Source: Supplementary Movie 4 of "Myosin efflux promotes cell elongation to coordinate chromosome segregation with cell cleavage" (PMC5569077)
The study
The authors film live neuroblasts (neural stem cells) in dissected, slightly squashed brains of third-instar Drosophila larvae. These cells divide asymmetrically into a large neuroblast and a small ganglion mother cell. The authors compare cells with normal chromosomes to cells with trailing chromatids, made either with a compound chromosome, C(2)EN, or by cutting chromosomes with the endonuclease I-CreI; which method was used here is not stated.

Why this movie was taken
To follow the nuclear envelope during mitotic exit in the two kinds of cell. Both are wild type apart from the trailing chromatids. Left column: normal chromatids; right column: trailing chromatids. Top: maximum projections of H2Az::mRFP (red, chromatin) and GFP::Nup107 (grey, a nuclear pore component). Bottom: DIC of the same fields. Clock in min:s; 00:00 is anaphase onset (start of sister chromatid separation). 29 frames, 20 s apart, to 09:20. No scale bar in the frames.

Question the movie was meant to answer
When and where does the nuclear pore marker appear on the chromatin, and is this the same or different in the two cells?

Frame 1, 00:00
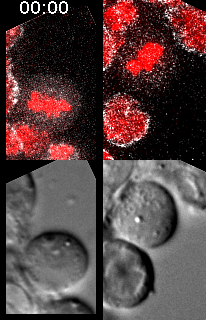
Both neuroblasts are at the start of anaphase, with their nuclear pores disassembled and their chromosomes condensed. H2Az packs into a dense plate in each, and DIC shows both cells round, without a furrow. Nup107, a scaffold subunit of the pore, forms only a diffuse haze, clearest in the normal cell, with no rim on the chromatin. Interphase neighbours provide the reference: their Nup107 outlines large nuclei with decondensed chromatin. The haze fades gradually out to the cell edge instead of stopping at the spindle, so it probably marks subunits dispersed through the whole cytoplasm. Fly neuroblasts are known to keep a matrix of envelope proteins around the mitotic spindle (PMC9485224), but neither that matrix nor membrane is labelled here.

In other systems, Cdk1 and other kinases phosphorylate nucleoporins to dismantle pores. As cyclin B is destroyed and phosphatases take over, Nup107 complexes return to chromatin and membranes seal around it. Meanwhile the spindle parts the chromatids, and an off-centre furrow separates the neuroblast from its small daughter.

Trailing chromatids challenge this sequence: if chromatin remains at the midzone, an envelope closing on schedule could exclude it. The cell could delay assembly everywhere, or only locally, perhaps through midzone Aurora B. The second cell's plate is lobed, but no trailing chromatid is distinguishable yet, so both cells start from a comparable pore-free state.

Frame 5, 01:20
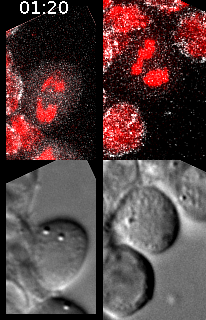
Both neuroblasts move their sister chromatids apart in anaphase A, while their pores stay disassembled. Once separase cuts cohesin, kinetochore microtubules pull the centromeres poleward and the arms follow. In the normal cell, the plate is still one mass at 00:40, stretches along the division axis by 01:00, and by 01:20 has become two facing crescents, consistent with long arms trailing behind the centromeres. In the second cell, the sets are distinct by 01:00. One is compact, while the other has a narrow neck leading to a lobe beside its sister; this is probably the trailing chromatin, although a tilted chromatid plate could look similar in projection.

Nup107 remains diffuse, without a rim on either cell's chromatin, while interphase neighbours keep theirs. Mitotic phosphorylation probably still blocks pore reassembly, so no difference in timing can be judged yet. DIC shows the normal cell elongating slightly, with no clear furrow in either.

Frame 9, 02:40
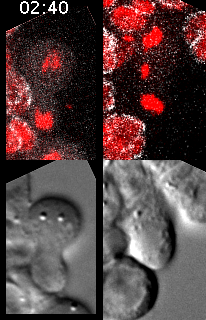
Both neuroblasts are in anaphase B, and their chromatin still carries no Nup107 rim. In the normal cell, the sets move apart as the cell elongates, probably through spindle elongation. Its cortex narrows by about 02:00 and has a clear off-centre waist by 02:40, so actomyosin is probably already constricting between the large neuroblast end and the small daughter end while the midzone is clear of chromatin.

In the second cell, the lobe was indeed trailing chromatin, not a tilted plate: its neck thins by 01:40, and from 02:00 it lies as a separate mass between the sets. It is probably an acentric fragment, or an arm linked by a thread too thin to detect, which would fit I-CreI cutting somewhat better than C(2)EN. This cell elongates distinctly only by 02:40, with no clear furrow, although neighbours partly hide its cortex.

Nup107 remains diffuse on all the masses, so pore assembly has not yet distinguished main from trailing chromatin.

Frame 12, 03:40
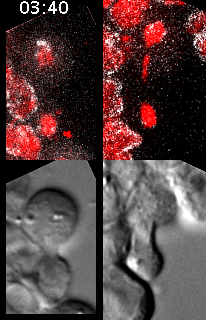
The normal neuroblast begins rebuilding its nuclear envelope, starting on the side facing the spindle pole. Nup107 appears as a faint spot on the poleward face of the neuroblast's chromatin at 03:00, brightens by 03:20 and broadens into a cap by 03:40, while the midzone-facing side stays bare. The daughter's set gains only small Nup107 specks, without a clear cap. Falling Cdk1 activity probably lets pore subunits bind; the polar bias could reflect membrane concentrated near the centrosome, or midzone Aurora B holding back assembly on the inner face. Its furrow has narrowed to a thin connection.

The other neuroblast shows its first faint Nup107 specks only at 03:40, on both main sets but not on the trailing chromatin. It has now elongated strongly, and a long, off-centre neck forms from 03:00. In other work, neuroblasts elongate in this way when chromatids trail, as cortical myosin gathers into broad lateral rings that partly constrict and help clear the cleavage site (PMC10238489); myosin is not labelled here. The trailing mass stretches into a thin rod within the neck, so it is probably under tension along the division axis. Pore assembly starts about 40 s later here, but because furrowing also lags, general slowness could explain this as well as a chromatin-dependent delay.

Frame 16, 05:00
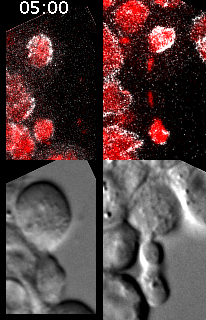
Both neuroblasts now rebuild their envelopes, and in the second cell this happens while chromatin still trails. In the normal neuroblast, Nup107 spreads from the polar cap down the sides, nearly encircling the chromatin by 05:00; its daughter gains specks and then a faint partial rim. The neuroblast's chromatin spreads over about 40% more area than at 03:40 without yet dimming, consistent with early nuclear expansion.

In the second cell, the trailing mass resolves into two rods by 04:00, so it was probably a pair of trailing sisters still touching. They move apart, one toward each main set, and the neck pinches between them. Nup107 is already strong on parts of the neuroblast's set at 04:00 and covers much of it by 05:00, but stays sparse on the side facing its rod. The daughter's set gains Nup107 more slowly, as spots mainly away from its rod. Neither rod shows a Nup107 rim.

Pore assembly began about 40 s later here, yet it catches up: both neuroblast sets are about halfway to their final Nup107 level near 04:00–04:10. It does not wait for the stragglers. Aurora B at the midzone, or on a DNA thread tethering an acentric fragment to its main set, as proposed for fly neuroblasts (PMC7289584), might keep the rods and facing gap pore-free, although weak signal on such small chromatin could be missed.

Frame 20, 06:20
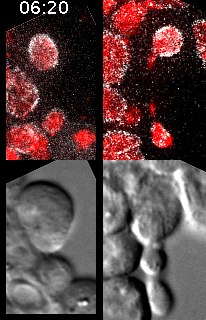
The trailing chromatin is now rejoining the neuroblast's nucleus in the second cell, through a part of the surface still without a clear pore rim. The neuroblast's rod reaches the main set by about 05:20–05:40, and by 06:20 its base is broad and continuous with it, leaving a tapered tail. Nup107 surrounds the rest of this rounding, swelling nucleus, but is less than half as strong at the junction. This supports local inhibition over a uniform delay, since pores accumulate elsewhere on the same nucleus. Aurora B is a candidate, unmarked here; membrane without pores could also be present.

The daughter's rod nears its set but stays separate, within a bulge of the neck; the main furrow lies between this bulge and the neuroblast, so each rod is on its own side. The daughter's set has only patchy Nup107, least on the side facing its rod.

The normal neuroblast closes its rim by about 05:20, with the midzone-facing side fainter than the poleward side. Its nucleus then enlarges and its H2Az begins to dim while the total signal stays about the same, as expected if swelling spreads the same chromatin over more space. Its daughter, without stragglers, also acquires a thin rim around much of its chromatin by 05:20–05:40, fainter than the neuroblast's.

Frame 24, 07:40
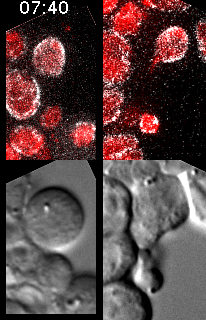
In the second cell, the daughter now takes its straggler into its main nucleus while pores accumulate elsewhere on that nucleus. The rod touches the set by 06:40, shortens to a knob at 07:00 and a nub at 07:20, and is gone as a separate structure by 07:40. Nup107 continues to build up in patches around the rounding daughter chromatin, but the rod itself shows none. Meanwhile the neck bulge draws in toward the daughter body, so cortical retraction could help bring the rod home.

The neuroblast's straggler merges more slowly. Its nucleus swells and its Nup107 rim sharpens, yet a thinning, pore-poor tail persists at 07:40, with Nup107 flanking its base. Two nuclei in one divided cell thus repeat the same pattern, strengthening the case for local rather than global inhibition; a membrane-open gap remains an inference.

The normal neuroblast rounds up with a complete rim. Its daughter loses both Nup107 and H2Az signal together, while its chromatin does not spread and neighbouring nuclei keep their brightness. It has probably sunk partly out of the imaged depth, so this fading says little about its pores or chromatin.

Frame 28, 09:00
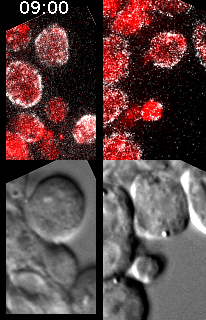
The second neuroblast is still drawing in its straggler, well after its daughter did. The chromatin tail keeps the nucleus teardrop-shaped at 08:40, and by 09:00 it is a shorter nub that still projects clearly from the nucleus. Nup107 outlines most of this nucleus but remains only about half as strong at the nub, so the last pore-poor site is still where the straggler entered. The main rim therefore assembled without shutting the straggler out, though whether the membrane stayed open there cannot be seen.

The extended cortex recoils over the same period: the neuroblast's tapered end rounds up mostly between 08:20 and 09:00, and the daughter's neck shortens. Relaxing elongation, probably actomyosin-driven, could help the tail retract, although nuclear swelling could also absorb it.

The normal neuroblast keeps its complete rim. A neighbouring cell at the edge of its field is also leaving mitosis: Nup107 spreads from one face of its compact chromatin over most of it by 09:00, so one-sided assembly is not peculiar to the filmed neuroblasts, although this cell's spindle axis is not visible. The second daughter keeps compact chromatin with patchy Nup107; the normal daughter is too dim to compare.

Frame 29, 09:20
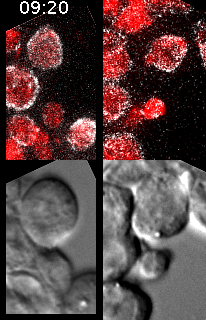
The second neuroblast draws its straggler in further during this last interval: the nub that projected at 09:00 is now a blunt, H2Az-rich corner. Nup107 is still sparser at this corner than around the remaining surface. The chromatin has thus joined the nucleus, but its entry site has not clearly caught up in pores when the movie ends; a slight rise there in this single frame is too small to interpret.

The rest of the system barely changes. The normal cell and its neighbours shift together, so that movement is tissue drift. The normal neuroblast keeps its rim, and its daughter remains dim in both markers. The second daughter's chromatin is still bright and compact, with patchy Nup107.

Overall, pores assemble on the main chromatin while stragglers and their entry sites lag, which favours local control, plausibly by Aurora B at the midzone or on a chromatin tether. Residual spindle microtubules are another possible barrier, proposed from other cells (PMC7289584). With one cell of each kind, and membrane, kinase and microtubules all unlabelled, the modest overall delay and the mechanism remain unproven.

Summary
At mitotic exit, neuroblasts part their chromatids, divide asymmetrically and rebuild nuclear pores as their nuclei expand. At 00:00 both cells have condensed chromatin without a Nup107 rim; by 01:20 their sister sets are separating. In the normal cell, a furrow is clear by 02:20–02:40, Nup107 appears on the neuroblast chromatin's poleward face at 03:00, caps it by 03:40, and the rim closes by about 05:20. The nucleus then swells while H2Az dims.

In the other cell, trailing chromatin lies between the main sets by 02:00 and splits into two rods by 04:00, as a long neck forms and pinches between them. Nup107 specks appear on the main sets at 03:40 and are strong on the neuroblast's set by 04:00–04:20, before the rods arrive. The neuroblast's rod joins at 05:20–05:40 but leaves a pore-poor tail at 07:40, a nub at 09:00 and a blunt corner at 09:20; the daughter's rod is absorbed by 07:40. Local inhibition of pore assembly, plausibly by Aurora B at the midzone or on a chromatin tether (PMC7289584), could let late chromatin rejoin its nucleus, but neither kinase nor membrane is labelled.

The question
The movie answers this partly: clearly for the neuroblast nuclei, less so for the daughters. Nup107 starts on the normal neuroblast's poleward chromatin at 03:00–03:20 and surrounds it by about 05:20. With trailing chromatids, it first appears about 40 s later, at 03:40–04:00, but then rises fast: both neuroblast sets are about halfway to their final level near 04:00–04:10. What stays delayed is local. The rods lack a detectable Nup107 rim, and the entry site has about half or less of the surrounding signal from 06:20 to 09:00 and is still sparse at 09:20. The sequence therefore differs mainly by location, with a modest delay in onset and a long delay in completing the rim. One cell of each kind, projected images and weak signal on small chromatin limit certainty; missing Nup107 does not prove missing membrane.

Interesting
First, a daughter can start with its neuroblast but build more slowly: in the second cell both main sets gain specks at 03:40, yet the neuroblast's set is about half filled by 04:00 and the daughter's only by about 05:00. It may inherit fewer pore components or less membrane. The normal daughter has a thin rim by 05:20–05:40, and its later fading affects both markers, so probably reflects depth. Quantifying Nup107 with membrane and nuclear-import reporters in full-depth stacks of many sister pairs would test this.

Second, the normal neuroblast also starts pore assembly poleward (03:00–03:40), and its midzone-facing rim stays fainter for minutes, so stragglers may prolong an existing polarity rather than create one. A neighbour leaving mitosis also assembles from one face, though its axis is unknown. I am moderately confident; imaging Aurora B activity and endoplasmic reticulum, then acutely inhibiting Aurora B after anaphase onset, could separate kinase control from membrane supply.

Third, the daughter's bulged neck retracts as its rod is absorbed (06:40–07:40), and the neuroblast's tapered end rounds as its tail shortens (08:20–09:00). In other neuroblasts, myosin leaves the cortex as the envelope reforms, and its activator Pebble moves into the nucleus around the end of furrowing (PMC10238489). I am guessing that a late or incomplete nucleus could prolong cortical contraction until stragglers are cleared. Cortical recoil may then help return chromatin, but a causal link is uncertain because the nucleus also swells. Imaging Pebble and myosin with Nup107, then cutting the cortex locally or inhibiting Rho-kinase after furrowing, could test it.

